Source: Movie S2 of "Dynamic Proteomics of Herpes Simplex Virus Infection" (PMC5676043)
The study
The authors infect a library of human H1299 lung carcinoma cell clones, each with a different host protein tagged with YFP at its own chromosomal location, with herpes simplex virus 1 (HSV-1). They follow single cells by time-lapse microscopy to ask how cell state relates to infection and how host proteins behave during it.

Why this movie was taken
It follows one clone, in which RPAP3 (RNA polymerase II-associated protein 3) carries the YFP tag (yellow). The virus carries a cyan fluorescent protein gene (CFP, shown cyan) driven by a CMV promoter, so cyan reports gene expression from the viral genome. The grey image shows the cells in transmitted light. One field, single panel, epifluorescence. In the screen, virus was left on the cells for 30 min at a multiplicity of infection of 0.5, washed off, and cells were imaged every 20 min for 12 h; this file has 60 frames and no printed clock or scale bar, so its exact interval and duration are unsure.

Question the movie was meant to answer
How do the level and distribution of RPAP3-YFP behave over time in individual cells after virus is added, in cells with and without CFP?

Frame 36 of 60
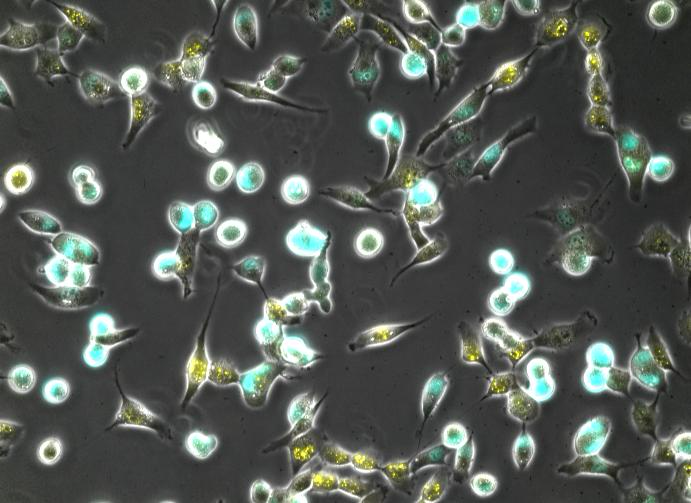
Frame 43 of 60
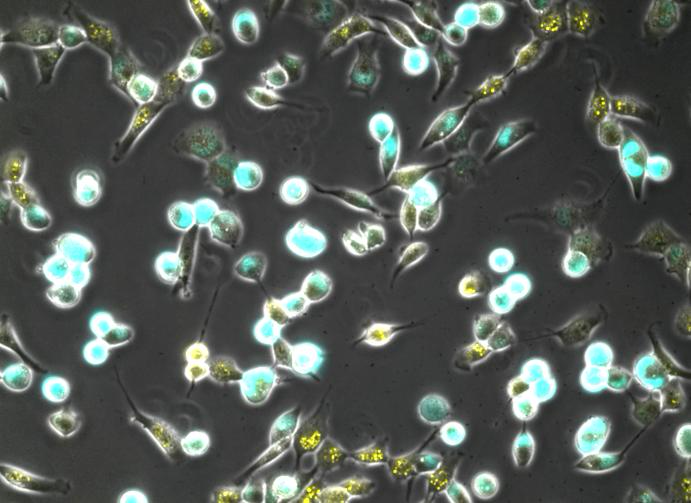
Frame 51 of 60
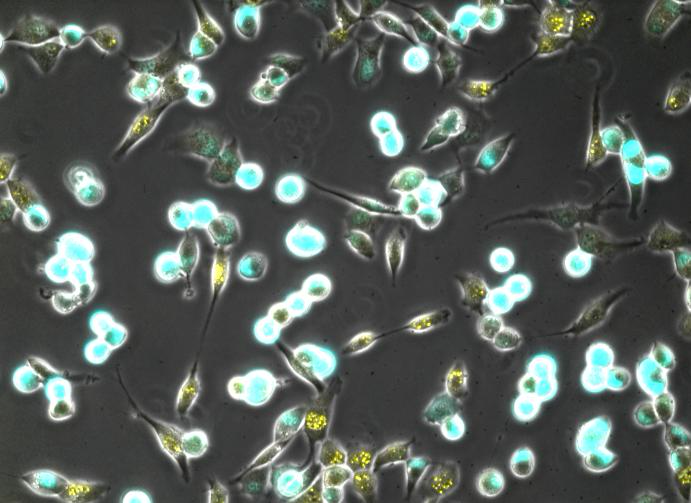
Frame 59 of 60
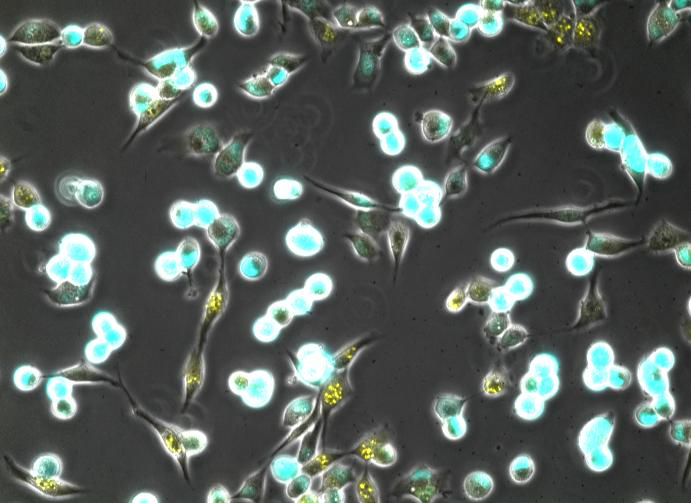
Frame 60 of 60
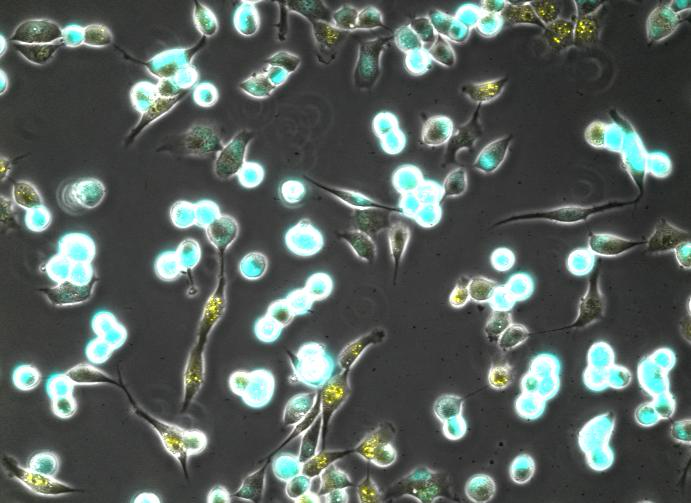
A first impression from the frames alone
A punctate cell gradually loses its RPAP3 puncta while in contact with strongly CFP-positive cells, without visible fusion or CFP. Seen: at frame 41 this cell is free and its RPAP3-YFP is bright. By frames 43-44 it abuts the CFP-positive cluster. Some puncta remain at frames 46-49, few at 51-54, and by 56-60 the signal is mostly diffuse. Its border stays distinct, and its own CFP is not evident. Inference: this could be local cell-to-cell spread caught before the reporter becomes detectable, or a bystander response to an infected neighbour. It is far slower than the dispersal within about two frames after apparent fusion. At least two other punctate cells touch CFP-positive cells and keep their puncta, so contact alone is not enough. The cell may also have been infected earlier by chance. The notes do not describe it.

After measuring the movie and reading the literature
Late-infected cell dims before viral reporter appears
A cell that settles against herpes-infected neighbours loses the spots of a host protein over several frames, and a faint viral signal then starts to appear inside it in the last frames, as expected if it has itself become infected.

The first reader saw a cell crawl up to infected neighbours and slowly lose its RPAP3 spots with no virus reporter of its own. The loss is real. After the cell settles at frame 44, integrated YFP drops from about 22,800 to 8,450 by frame 60, while a nearby punctate cell holds its signal. The cell is spreading and in focus.

Two parts of the description change. The cell does begin to turn cyan: cyan excess on the side facing away from the cluster averages 1.8 in frames 44-54 and 5.4 in 55-60, and none of 198 comparable windows from 16 spot-keeping cells reaches that. The signal is faint and uneven, and single frames of keepers go as high. And frame 41 was not a clean start: in frames 27-33 the cell lay beside another CFP-positive cell. Since its decline begins within a frame or two of the later touch, the earlier approach is a possible source.

It is one of 13 hand-called cells that lose their spots late; 16 kept them. About 9 of the 13 ended clearly cyan. Before loss, and with the cells' own cyan frames removed, losers spent 0.47 of frames within 20 pixels of bright CFP, against 0.12 for cells still at risk at the same time (p = 0.0001). The result stands without this cell.

Several results limit this. Five of 16 keepers had sustained contact and kept their spots, and two losers had no exposure within 20 pixels. Two cells turned cyan while holding more than half their YFP. The SUMO2 movie has only four usable losers, p = 0.05. Scoring was not blinded and crowding is not controlled. No stain, antibody, mutant or uninfected movie is available, so cause and route are untested.

The source paper already gives the core explanation: RPAP3 falls before CFP and needs ICP0, and Fig. 6B shows a faded cell before CFP is visible. CFP tracks ICP4, and new virus is made from 6 h. Contact is not discussed in the passages read. Spread by contact, with a host nuclear change before the viral marker at plaque edges, is in a review I opened (PMC3280513).

I read this as an ordinary infection caught between RPAP3 loss and reporter onset, probably acquired late from a neighbour. Slow primary infection is the main rival. What is left as new is a contact association in one movie.

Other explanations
Slow primary infection from the inoculum (about 20%). Against: bright for over 40 frames, and late losses follow exposure to CFP-positive cells more than time-matched cells do. For: nothing shows when virus entered.
Bystander response without infection (about 7%). Against: own CFP begins to rise, and 5 of 16 keepers had sustained contact without loss. For: the rise is faint and the film stops.
Fusion with cytoplasm mixing (under 5%). Against: border stays distinct and CFP does not jump.
Focus, rounding, bleaching or scaling (about 3%). Against: the cell spreads, stays sharp, and a neighbour keeps signal.
Bleed or compression giving the late cyan (about 10% for the cyan alone). Against: 0 of 48 near-CFP keeper windows match it. For: colour is blocky and the signal faint.

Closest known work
Nearest: PMC5676043 (source, opened): same protein and cells, RPAP3 loss before CFP, ICP0-dependent. Left as new: the link of late loss to infected neighbours, in one movie.
PMC3280513 (opened, passages): review stating that HSV-1 spreads by cell contact as a plaque grows, and that PML at the plaque edge can become asymmetric before detectable ICP4. Same idea: a host nuclear change precedes the viral marker in newly infected neighbours. Differs: PML recruitment, the pictured example an ICP0-null virus.
Not opened, abstracts seen: PMC6570482 (single-cell HSV-1), PMC10374626 (cell state), PMC8310316 (live plaque assay), PMC11406995 (virion exocytosis).
A search for RPAP3 with HSV and ICP0 surfaced only the source paper as an RPAP3 study.

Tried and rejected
Luma top-hat granularity: noisy, and phase granules count. Core cyan as CFP test: replaced by the far-side half. Automatic track of the target: swapped cells, so waypoints were set by hand. Unfiltered automatic contact rates (9 of 9 losers in contact, p = 0.0003): not relied on, because a cell's own CFP counts as contact; filtered, p = 0.014. A check's unmatched p = 0.001: superseded by the time-matched test. A check's Fisher test used a hand-entered table and is dropped. Track 74 looked contact-free by centre distance; close up it touches a rounded CFP-positive cell from about frame 42. Track 30 was excluded as a CFP-positive swap; 66, 67, 71 and 75 as ambiguous; 8 as the fast case; other detected tracks were not hand-scored. First script failed on a missing module.

